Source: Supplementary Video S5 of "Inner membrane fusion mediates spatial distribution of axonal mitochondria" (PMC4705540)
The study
The authors film mitochondria in single motor neuron axons of dissected third-instar Drosophila larvae, track their movement, size and shape by computer image analysis, and ask how encounters between individual mitochondria relate to their distribution along the axon.

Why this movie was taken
It is one of a set of example movies illustrating how the authors classify encounters between mitochondria; it includes a stationary and a moving mitochondrion. The larva is most likely a control (SG26-1 Gal4 driving UAS-mito-GFP), though the caption does not state the genotype. The single grey-scale panel shows mito-GFP, which labels mitochondria (bright on dark), by wide-field fluorescence with a 100x objective. The imaged region is about 500 µm from the ventral ganglia; which side faces the cell body is not stated. The number at lower left is time in seconds, running from 64 to 162 s, one frame every 2 s. Scale bar 5 µm.

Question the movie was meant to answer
What happens to the position, size and shape of individual mitochondria when a moving one and a stationary one meet?

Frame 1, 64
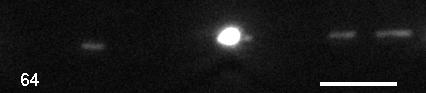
This is a stretch of a single larval motor neuron axon, a narrow tube whose mitochondria supply ATP and buffer calcium far from the cell body. Mito-GFP labels only these organelles, so the axon itself is unseen and is traced by their alignment. From other work, axonal microtubules are mostly oriented plus-end out; kinesin-1, coupled through Milton and Miro, carries mitochondria toward the terminal, and dynein carries them back. Many mitochondria stay parked, probably through anchoring or inactive motors, so a moving one must pass, stop at, or fuse with those in its path. The movie asks which happens, and whether either partner is shifted or reshaped.

At 64 s the mitochondria are sparse and unequal. Three are dim, slender rods about 1.5 to 2.5 µm long, lying along the axon as expected for organelles aligned with microtubules. Between them sits a much brighter, rounded body roughly 1.5 µm across, perhaps a swollen mitochondrion or several packed together; saturation hides any internal boundaries and inflates its apparent size. A small, faint mitochondrion, or a protrusion of the large body, touches the side facing the paired rods. A single frame cannot show which mitochondria are moving, nor whether this contact is an encounter already under way.

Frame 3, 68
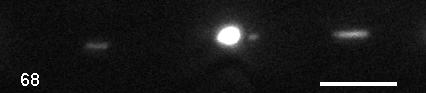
The far rod of the pair is the faster mover. It runs toward the large body at about 0.7 µm/s, a motor-driven speed, and meets its neighbour within 2 s. Kinesin or dynein could be responsible, since the cell-body side is unknown. At 66 s the two rods form one line with a brighter spot where their ends probably overlap. By 68 s they occupy a single stretch about 2.4 µm long, the mover's original length, and brighter than either rod alone. The mover has therefore probably slid alongside the shorter rod with only modest slowing, from about 0.8 to 0.6 µm/s, their signals summing below optical resolution. End-to-end fusion would have left a longer mitochondrion, though transient fusion cannot be excluded.

The neighbour is not pushed along but travels the opposite way. The brightest part of the stretch, where the two signals sum, places it about 0.2 µm from its start at 66 s and 0.6 µm by 68 s, so it probably has its own motors; the distant isolated rod also creeps that way, by about 0.2 µm. The large body stays put while the faint mitochondrion beside it edges away, opening a dim gap that favours a separate organelle, although a thin tether could remain.

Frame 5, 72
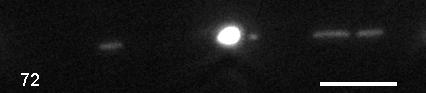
The two rods have passed each other and separated as distinct mitochondria. At 70 s they overlap only at a short brighter spot between dimmer arms, and by 72 s a gap of about 0.4 µm divides them. The longer rod, still about 2.4 µm, is now nearer the large body and the shorter one, about 1.8 µm, is behind it. Exchanged order with lengths kept supports sliding past over fusion, although a brief kiss-and-run exchange would leave no trace with a single label.

The mover has slowed to about 0.3 µm/s, perhaps from drag or tethering during the pass. The shorter rod keeps travelling the opposite way, covering about 1.1 µm in 4 s. The distant isolated rod goes that same way by a similar amount, approaching the large body. Opposite directions imply different net motors, probably kinesin-1 on one and dynein on the other. The large body and its faint companion stay parked, as if anchored.

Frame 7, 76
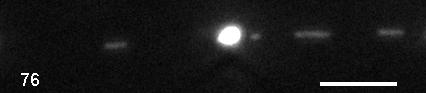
The two rods that passed each other are now running apart as independent mitochondria. The gap between them widens from about 0.4 to 3 µm, with no visible matrix bridge across it. Both keep their lengths (about 2.3 and 1.7 µm), so the pass left no lasting change in size or shape, as expected if they slid by on different microtubules or different sides of the axon.

The longer rod moves at only about 0.2 µm/s until 74 s, then about 0.4 µm/s. Since it stayed slow after separating, drag or tethering by its neighbour, suggested earlier, is an unlikely full explanation; fluctuating motor engagement is probably involved. The shorter rod departs at about 0.35 µm/s, much the speed it held while the two overlapped, so it has its own net motor drive and the contact did not visibly hold it back.

The distant rod has slowed, creeping only about 0.3 µm toward the large body. That body stays parked, and its faint companion merely jitters beside it. The longer rod, about 2 µm from this companion, is heading for the next encounter.

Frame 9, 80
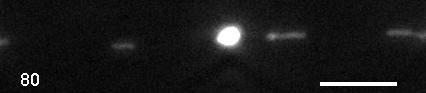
The longer rod has begun its next encounter, and its partner came to meet it. It keeps running toward the large body at about 0.4 µm/s, while the faint mitochondrion leaves that body's side and travels the opposite way, about 0.4 µm by 78 s and 0.65 µm more by 80 s. They now overlap at the rod's leading tip, which is brighter. The combined length, about 2.5 µm, barely exceeds the rod's own, so summed signal from two overlapping organelles explains this best; fusion cannot yet be judged.

The companion is therefore not parked, as I wrote earlier, but a separate mitochondrion with its own drive, moving before contact and leaving no visible tether to the still-stationary large body.

The shorter rod slows to 0.1–0.2 µm/s and nears or touches another mitochondrion entering from its far side. The distant rod pauses, then advances about 0.5 µm, probably intermittent motor engagement. Behind it, another mitochondrion enters, heading the same way.

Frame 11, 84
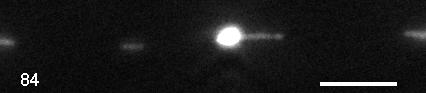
The longer rod passes its small companion and reaches the large body. The brighter overlap shifts from the rod's leading tip at 80 s to its middle at 82 s, when the pair is only as long as the rod alone (about 2.3 µm). By 84 s a faint spot, probably the companion, marks the trailing end. This sequence favours sliding past over stable fusion, though no gap separates the two yet.

The companion advances about 0.4 µm, then seems to pause, while the rod speeds up from 0.2–0.3 to roughly 0.6 µm/s, so overlap did not stall it; more motors may have engaged. The rod's tip now meets the large body's edge, but glare there hides whether they touch, overlap or join. The body's centre holds still, consistent with firm anchoring.

The distant rod pauses, then advances about 0.6 µm, again intermittently. The shorter rod resumes at about 0.3 µm/s and is leaving view, overlapping the incoming mitochondrion without visibly stopping.

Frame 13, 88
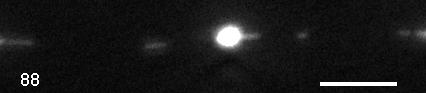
The longer rod and its small companion have separated, so sliding past is now the better-supported reading, although the single label still cannot exclude a brief fusion. A clear gap opens by 86 s, and the companion, still a small spot, runs off at about 0.25 and then 0.5 µm/s in its original direction. It evidently kept its own motor drive through the encounter.

The rod pulls its trailing end about 1 µm or more toward the large body by 86 s, then stops. About 1.2 µm still projects, so if its length is unchanged, roughly 1 µm lies over, beside or within the glare of the body. Nothing emerges on the far side, and the parked body holds still. Docking, tangling, motor pausing or early fusion could explain the stop.

The distant rod now runs more steadily, at 0.3–0.4 µm/s, with the mitochondrion behind it keeping pace. At the opposite edge, a faint mitochondrion, probably the incoming one, clears the departing shorter rod.

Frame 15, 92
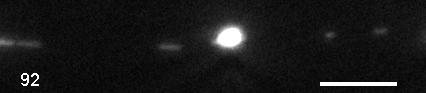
The longer rod has resumed its run and is probably passing the large body, so the stop at 88 s looks like a pause rather than stable docking. Its trailing end advances about 0.25 µm by 90 s, then the remaining 1 µm or so disappears into the glare by 92 s, at roughly 0.5 µm/s. As it does, a faint bulge appears on the body's far side, where the leading tip of a 2.3 µm rod should emerge. Fusion, or retention within the cluster, would also remove the tail; a separate rod leaving would settle it. The parked body barely moves, so the passing motors do not drag it from its probable anchor.

The companion runs steadily at about 0.45 µm/s, while the incoming faint mitochondrion approaches it at 0.3–0.45 µm/s, setting up another head-on encounter. The distant rod continues toward the body at about 0.25 µm/s. Its follower slows, with another mitochondrion close behind across a narrow gap.

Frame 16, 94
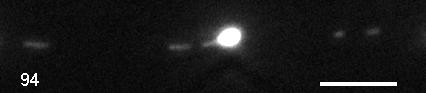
The longer rod is probably emerging on the far side of the large body, continuing its original direction. The faint bulge at 92 s has grown into a slender process projecting about 1 µm, its tip advancing at roughly 0.3 µm/s. This supports passage over simple retention, but the process is still continuous with the glare, so a tubule pulled from the body, or a rod fused to it, is not excluded. The body hardly shifts, as if its anchor outweighs any pull.

The distant rod advances at about 0.3 µm/s, leaving less than 1 µm before it meets this tip head-on. Its follower keeps its length and moves about 0.5 µm the same way, but the mitochondrion close behind that one is gone apart from a trace at the edge. It probably ran back out of view at about 0.5 µm/s or more, since the follower neither lengthens nor brightens as fusion would predict.

The companion and the incoming mitochondrion converge, both slowing to 0.2–0.3 µm/s, with about 1.5 µm between them.

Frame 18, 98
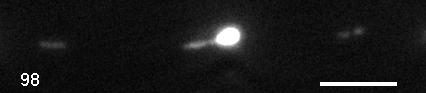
The head-on encounter beside the large body has begun: the distant rod and the emerging process meet and probably overlap. A narrow dark seam still divides their ends at 96 s. By 98 s they form one continuous line with a brighter stretch, about 1 µm long, as summed signal from two side-by-side mitochondria would give. Fusion is not excluded, nor is it clear yet that the process is free of the large body. The distant rod's trailing end advances at about 0.15, then 0.25 µm/s, so contact does not visibly stall it. The large body stays put and keeps its shape.

The small companion and the incoming mitochondrion probably pass each other. They merge into one spot at 96 s and are two again by 98 s, with the compact, brighter one now ahead in the companion's direction. Kept motor drive explains this better than rebound, at mean speeds of about 0.3 and 0.45 µm/s. Transient fusion remains possible.

The follower keeps its length and runs at 0.2–0.3 µm/s.

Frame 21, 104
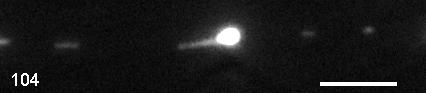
The encounter beside the large body is being resolved, probably with the longer rod and the distant rod sliding past each other. The outer end, which had been moving inward, turns outward: its tip advances about 0.25 µm by 100 s, then barely moves. The bright overlap spreads toward the body and evens out into a process about 2.5 µm long. The outer tip is therefore probably now the longer rod's leading end, while the distant rod has moved alongside it or into the glare. Fusion would also even out the signal. The process stays continuous with the unmoved large body, so the stall could reflect tethering or a motor pause.

The companion and incoming mitochondrion are now about 4 µm apart as distinct spots, supporting a pass with no lasting union. Both decelerate, the incoming one from about 0.5 to 0.25 µm/s and the companion from 0.15 to below 0.1 µm/s, well after separating, so motor fluctuation is likelier than contact drag.

The follower advances fitfully, and another mitochondrion enters behind it.

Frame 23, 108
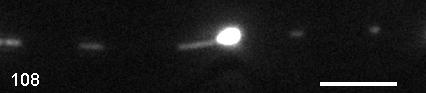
The mitochondrial process beside the large body has stalled: its outer tip has not measurably moved since 104 s, and it still projects about 2.4 µm. If it is the longer rod, nearly its whole length is now clear of the body, yet it neither pulls free nor retracts. An idle motor, docking at its trailing end, or fusion with the body or the distant rod would all look like this. The distant rod has not emerged on the body's other side and may be hidden in its glare. The body holds its place and shape.

Transport elsewhere in the axon continues, so this arrest is local. The follower accelerates from about 0.3 to 0.5 µm/s at constant length, bringing it within about 5 µm of the stalled tip, while the mitochondrion behind slows from about 0.2 to 0.15 µm/s. The companion and the incoming mitochondrion nearly pause until 106 s, then resume their original directions at about 0.15 and 0.3 µm/s, so their slowdown was temporary, probably from fluctuating motor engagement.

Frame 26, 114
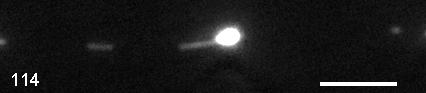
The incoming mitochondrion has sped up and reached the large body, opening a new encounter between a mover and a parked organelle. It covers about 1 µm by 110 s and 1.5 µm more by 112 s, accelerating from 0.5 to 0.7 µm/s, and by 114 s is probably lost in the body's glare. It thus approaches at full speed, with more motors probably engaged. Passage, docking and fusion remain open, since nothing new has emerged on the far side.

The body and its stalled process keep their shape, shifting less than 0.1 µm, and the distant rod still has not reappeared. Either prolonged docking or fusion within this cluster would fit.

The follower advances about 0.7 µm by 112 s, then pauses. The mitochondrion behind it reverses after 110 s, backing out at about 0.2, then 0.4 µm/s. It was over 3 µm from the follower, so contact with that neighbour cannot explain the switch; a shift in kinesin–dynein balance is likelier, though another mitochondrion may touch its rear. The companion runs steadily at about 0.25 µm/s.

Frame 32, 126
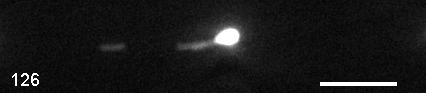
The process beside the large body is no longer fully stalled. Its outer tip draws in about 0.3 µm by 120–122 s, then extends about 0.45 µm by 126 s, while the body's centre stays put. A motor tug-of-war, or a tether holding its inner end, could produce this wavering without escape. A brighter stretch appears at the process's base at 118 s and lies farther out by 126 s. This is probably the incoming mitochondrion creeping out past the body at 0.1–0.2 µm/s, much slower than its approach, although the hidden distant rod or uneven focus could contribute. Nothing has separated, so fusion remains open.

The follower backs up about 0.5 µm by 116 s and 0.2–0.3 µm more by 120 s, pauses, then runs forward again at about 0.25 and then 0.55 µm/s. It keeps its length and lies over 3 µm from the tip, so its reversals need no contact; shifting kinesin–dynein balance is likelier. The mitochondrion behind it is out of view by 116 s, and the companion leaves after running at about 0.35 µm/s.

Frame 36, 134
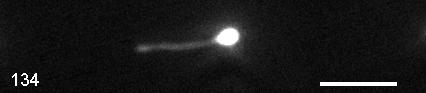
The process beside the large body extends in earnest and meets the follower head-on. Its tip runs outward at about 0.25 µm/s, stretching it from about 2.4 to 3.6 µm by 130 s while the body stays parked. That exceeds the longer rod's original length, so a single unchanged rod no longer explains it: either two mitochondria lie partly in tandem, or a motor is drawing out a tubule still joined to the body. The brighter stretch moves outward too, leaving a thin, dim neck at the body. Over 124–130 s the body's saturated core loses about 15% of its area, as it would if an overlying organelle slid clear or if the body gave up some of its own matrix; both fit either reading.

The follower runs in at 0.35–0.4 µm/s, keeping its 1.7 µm length, and closes the remaining 0.8 µm gap by 132 s. Together they form an unbroken line about 5.3 µm long, close to their summed lengths. End-to-end fusion is therefore possible, but the brightest spot lies mid-line at 132 s and at the outer end by 134 s, suggesting overlap shifting as organelles slide past. The outer end holds still over those last 2 s, so arrest and exchanged positions cannot yet be distinguished.

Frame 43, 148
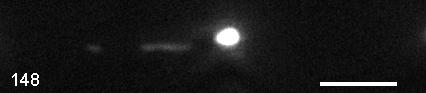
The elongated process comes off the parked body, resolving the crowded encounter. A small mitochondrion, about 0.9 µm and probably the incoming one, splits from the line's outer end by 136 s and runs outward fitfully at about 0.1–0.45 µm/s. It probably accounted for some of the earlier excess length, and the separation argues against stable end-to-end fusion with the follower.

The bright overlap, probably the follower, meanwhile slides along the remaining rod toward the body at about 0.3 µm/s. The overlap is about as bright as the two organelles' signals added together, which favours lying side by side over merging. By 144 s the rod is evenly dim, as if its partner had moved into the glare.

Between 134 and 138 s the thin neck at the body gives way to a narrow gap, and a bud about 0.6 µm long stays on the body. This could be membrane scission of a tubule that had joined rod and body, or the hidden distant rod's end. The rod draws back against the body by 140 s, while the follower slides inward over it, then leaves at about 0.4 µm/s by 146 s. It is probably the original longer rod, but is about 3.1 µm long rather than 2.4. Its total mito-GFP signal is within about 10% of the original's, so stretching, or a small gain by fusion, fits better than merging with another whole rod. The body stays anchored and similarly sized; the distant rod and follower remain unseen, so their docking or fusion there is open.

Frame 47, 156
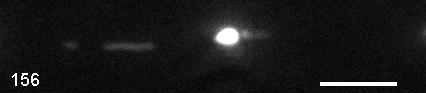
The parked body's other side now releases material: a faint process appears there by 150 s, projecting about 1 µm, creeps until 152 s, then reaches about 2 µm by 156 s, its tip accelerating to roughly 0.25 µm/s. It is probably the follower or distant rod emerging in its original direction. The follower's disappearance by 144 s and its speed on the way in fit this timing, which weakens the case for permanent docking. A brighter spot at the base at 156 s could be a trailing end or a second mitochondrion. The process still joins the glare, so a tubule drawn from the body remains possible. The body itself stays anchored.

The departing rod slows to about 0.1 µm/s, then speeds up to 0.6 µm/s, while its length holds near 3.2 µm. It is about a third longer than the original rod but carries only some 10–15% more mito-GFP in total; an added distant rod or follower would have raised that by about half. A whole partner fused or travelling in tandem is therefore unlikely. More probably the same matrix is spread along a longer, slightly dimmer mitochondrion, perhaps with a small gain by fusion. It keeps that length with no visible tether, so any stretching has outlasted the pull. The small mitochondrion ahead decelerates from 0.35 to below 0.1 µm/s, so the rod is gaining on it.

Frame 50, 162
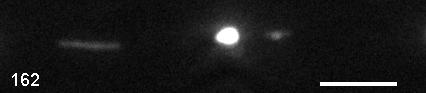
The parked body has released a mitochondrion, so a tubule still joined to it is now ruled out: a gap opens by 158 s and reaches about 1.6 µm by 162 s. The released organelle, roughly 1.7 µm long, runs on with its brighter part accelerating from about 0.25 to 0.4 µm/s. Its size and direction suit the follower, though the distant rod is possible. It is no longer an even rod: its brighter part shifts from rear toward the middle, with a dim tail ahead. Its total mito-GFP is only about 5–25% above the follower's, so either one rod's matrix has bunched up or any second organelle overlapped with it is small. The body keeps its position; its saturated core is about 10% smaller in area than at 154 s, which could be an overlying organelle gone, a little matrix lost or a slight focus change.

The departing rod catches the small mitochondrion, which had nearly stopped. They touch at 160 s and by 162 s form one even line about 4.0 µm long, near their summed lengths, without a bright overlap. Its outer end also advances about 0.5 µm, so pushing, renewed motor drive or fusion could apply; the movie ends before this resolves.

Overall, movers mostly passed the parked body, often after pauses, without displacing it. One entrant, about one dim rod's worth of signal, remains unaccounted for: retained there, overlapped or fused.

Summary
Motor neuron axons distribute ATP supply and calcium buffering by moving some mitochondria along microtubules and parking others. Here a large, bright mitochondrion or cluster stays parked from 64 to 162 s while smaller ones run in both directions at about 0.1–0.8 µm/s, probably on kinesin-1 or dynein.

Two rods, both moving, pass each other at 66–72 s and keep their lengths. The longer rod then passes a small companion (80–86 s), enters the parked body's glare and probably emerges beyond it by 94 s. There it meets the distant rod (98 s), and a process beside the body stalls at 104–114 s, then wavers until about 126 s. Another mitochondrion enters the glare at 114 s and the follower joins the line at 132 s.

The crowd then clears: a small mitochondrion separates by 136 s, a long rod parts from the body at 138 s, leaving a short bud, touches it again and leaves by 146 s, and another mitochondrion leaves the opposite side by 158 s. At 162 s the long rod and the small mitochondrion form one line, unresolved.

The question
The movie answers this partly. Position is clearest: the parked body's centre shifts only about 0.1 µm from 64 to 162 s despite several arrivals and departures. Movers usually keep their direction, often after pausing; 66–76 s shows the cleanest pass, although there both rods were moving.

The body's saturated core grows by about 12% in area as the longer rod enters (84–92 s) and ends about 15% smaller than at first. Overlap explains the growth; the loss could be real, but its halo also changes, so a focus shift is possible, and saturation hides its true content.

The mover's size probably changed. The rod leaving at 146 s measures about 3.1 µm, against 2.4 µm before, yet its total mito-GFP is only some 10% higher. The authors' supplement lists this movie as an example of combined fusion and fission between a stationary and a moving mitochondrion. The long attachment, thinning neck and changed length fit that, but identities were lost in the glare and one label cannot prove it.

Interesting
1. Movers linger at the parked body: the process beside it stays attached for over 40 s (94–138 s) before a rod leaves. The body may locally hinder traffic through temporary fusion, crowding, tethers or an anchor of the kind syntaphilin provides in vertebrate axons. The delay is clear; its cause is a guess. Compare pause frequency at parked mitochondria and in empty axon, with microtubules labelled.

2. A mitochondrion can apparently leave longer without gaining much matrix. The departing rod's signal is far short of what fusion with another whole rod would give, so stretching with a small exchange is likelier; mistaken identity remains possible. Entrants brought in more signal than left, by roughly two thirds of a dim rod, so something was probably retained at the body; my confidence is moderate. Photoactivate matrix GFP in the parked body and look for it in departing rods, with and without Marf or Opa1 knockdown.

3. Direction can switch without visible contact with another mitochondrion. The follower reverses twice (114–126 s) over 3 µm from the nearest tip, suggesting changing kinesin–dynein balance. The reversals are fairly certain; the mechanism is not. Test with motor or Miro mutants, imaging calcium and unlabelled obstacles such as other organelles.

